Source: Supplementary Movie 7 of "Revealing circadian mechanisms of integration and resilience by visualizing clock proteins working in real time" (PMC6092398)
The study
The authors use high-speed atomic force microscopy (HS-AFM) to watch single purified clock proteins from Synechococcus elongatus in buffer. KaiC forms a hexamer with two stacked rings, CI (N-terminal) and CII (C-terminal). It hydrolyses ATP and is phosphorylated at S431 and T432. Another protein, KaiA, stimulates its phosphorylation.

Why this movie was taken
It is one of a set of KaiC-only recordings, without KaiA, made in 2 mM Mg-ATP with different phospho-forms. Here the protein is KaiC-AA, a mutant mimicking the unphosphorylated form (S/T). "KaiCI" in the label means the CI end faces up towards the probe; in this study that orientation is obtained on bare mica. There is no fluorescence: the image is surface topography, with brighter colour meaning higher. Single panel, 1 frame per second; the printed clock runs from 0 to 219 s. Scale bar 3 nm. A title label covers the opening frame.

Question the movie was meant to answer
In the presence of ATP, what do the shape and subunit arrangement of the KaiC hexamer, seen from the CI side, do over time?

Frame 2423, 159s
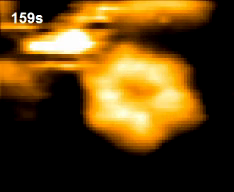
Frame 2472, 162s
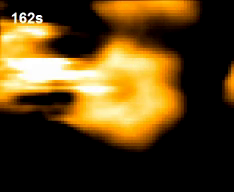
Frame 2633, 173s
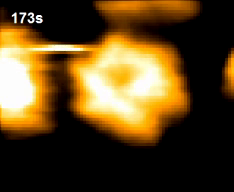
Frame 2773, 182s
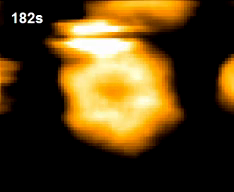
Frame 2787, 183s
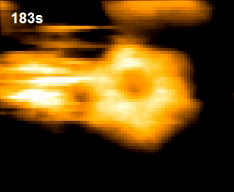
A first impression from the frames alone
Loose protein appears to switch repeatedly between the same two places. Seen: tall streaked material lies in or over the cleft at 159, 182 and 199 s, and each time the neighbour's usual site is low or nearly empty. Material is back at that site at 162, 183 and 201 s. The thin streak at 173 s reaches the same part of the ring. Inference: reciprocal occupancy suggests one mobile body, perhaps tethered or held weakly at two docking places, rather than unrelated proteins arriving at random. The CI corner it covers reappears intact. Probe dragging could make the same pattern, because geometry fixes where a pushed body would lodge. The earlier notes treat each event separately.

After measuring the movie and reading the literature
Loosened neighbour moves about beside a steady ring
After a particle beside a clock-protein ring came loose, tall material lay in a gap about 7 nanometres away in three episodes in one movie, each time with the neighbour's place nearly empty; what moved it was not tested, but disturbance by the scanning probe is the simplest guess.

First, the limits. The tests that would show what moves the material, rotating the scan, lowering the force and measuring total volume, cannot be run here. White is saturated and the neighbour leaves the frame at the left. So the cause is inferred, not tested, and everything rests on three episodes in one movie.

What is seen. A KaiC ring sits beside a taller neighbour. The neighbour is steady at first, changes at about 55 s, loses its upper mass at 115-117 s, and then varies more and more from scan to scan. In this late phase, tall material fills the gap between ring and upper particle at 158-161, 182 and 199 s. In 3 of 3 of these episodes the neighbour's place is nearly empty, and this survives locking the regions to the ring to remove jumps in framing. The circular-shift p is 0.014, the smallest that test can give; an episode-level estimate ranges from 0.006 to 0.068 with the definition of empty.

What speaks against a tidy two-place switch. Of 23 scans with the neighbour's place empty, 17 have no body in the gap, and in 10 of those material lies at upper left. If weak signals in the gap are counted, only 2 of 8 episodes are exclusive. After 199 s the place refills only around 207 s, not by 201 s, and at 173 s the streak crosses while the place is full.

The simplest reading is a loosened particle, or part of one, displaced by the probe with some diffusion, and caught in gaps. Horizontal tearing and progressive loosening fit. Against it, nearly half the 6.9 nm displacement lies across the fast axis, and a roughness measure of streaking does not grow with time. Spontaneous docking, separate fragments and instrument effects all remain possible; neighbour signal still covaries with framing.

Other movies do not repeat it: 0 of 3 in which it could be measured (Movies 5, 9, 11). By eye, 3 of 5 opened have unstable or streaked material near CI-up hexamers.

The paper's figure for this experiment, Supplementary Fig 2, is cropped to exclude all but a corner of the neighbour, and the parts of the text read do not mention it. The nearest published result is probe-induced unbinding with fast-axis tails in HS-AFM (PMC7496922). Little beyond one more probable example is new. It says nothing established about KaiC assembly.

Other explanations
1. One body switching spontaneously between two weak docking places, or tethered (about 10%). For: 3 of 3 strong episodes exclusive; return in 1-2 s in 2 of 3. Against: 17 of 23 empty-site scans have no cleft body; an upper-left place is used; third return delayed about 8 s; no tether seen. Cause untested.

2. Unrelated molecules or fragments arriving in turn (about 15%). For: visible amount varies; the crop hides the left; only 2 of 8 weak episodes are exclusive. Against: 0 of 6 strong cleft scans have a full neighbour site.

3. Mainly instrumental: tip contamination, feedback, levelling or framing (about 10%). For: after locking, the neighbour site still covaries with the upper particle (-0.57) and with vertical framing (+0.64); the pore fills in relative to the ring (pore/ring 1.32 to 1.52). Against: 3 of 3 exclusion survives locking, and the ring is still resolved in those scans.

KaiC subunit exchange or ATP-driven disassembly could have produced a fragment under any of these; untested. The quoted rate of about 90 ATP per day per hexamer makes second-scale ATP-driven hops unlikely.

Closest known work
Nearest: PMC7496922 (opened). HS-AFM scanning disrupts streptavidin-biotin binding even under gentle conditions, depending on line rate and set-point, and at high set-point proteins show fast-axis tails. Same: scanned proteins can be detached and streaked. Differs: ligand occupancy on DNA origami; no single body followed between places. What is left as new: only one example (3 episodes, 1 movie) of material in a cleft when a loosened neighbour's site is empty.
PMC10077026 (opened): moving objects are distorted because lines are recorded at different times; retrace adds contact. It also says HS-AFM invasiveness is low, which counts against a probe cause.
PMC11957059 (opened): KaiC-CI hexamers inferred to split into two oligomers after hydrolysis; bulk chromatography and models, no imaging.
PMC6092398 (source, opened): the same recording; not mentioned in the parts read.
Six searches found no report of this switching.

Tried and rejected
Volume conservation: came out unconserved, but invalid because of saturation and cropping. Line-by-line exclusion: +0.17, no support, though streaks span both regions. Raw line period: no clear peak, so line time not estimated. Row/column roughness ratio: no steady rise, counts against growing streaking. Sector correlation -0.76 in the late main movie: not used because framing and upper-particle brightness covary. Lower cleft thresholds: exclusion fades to 2 of 8 episodes.

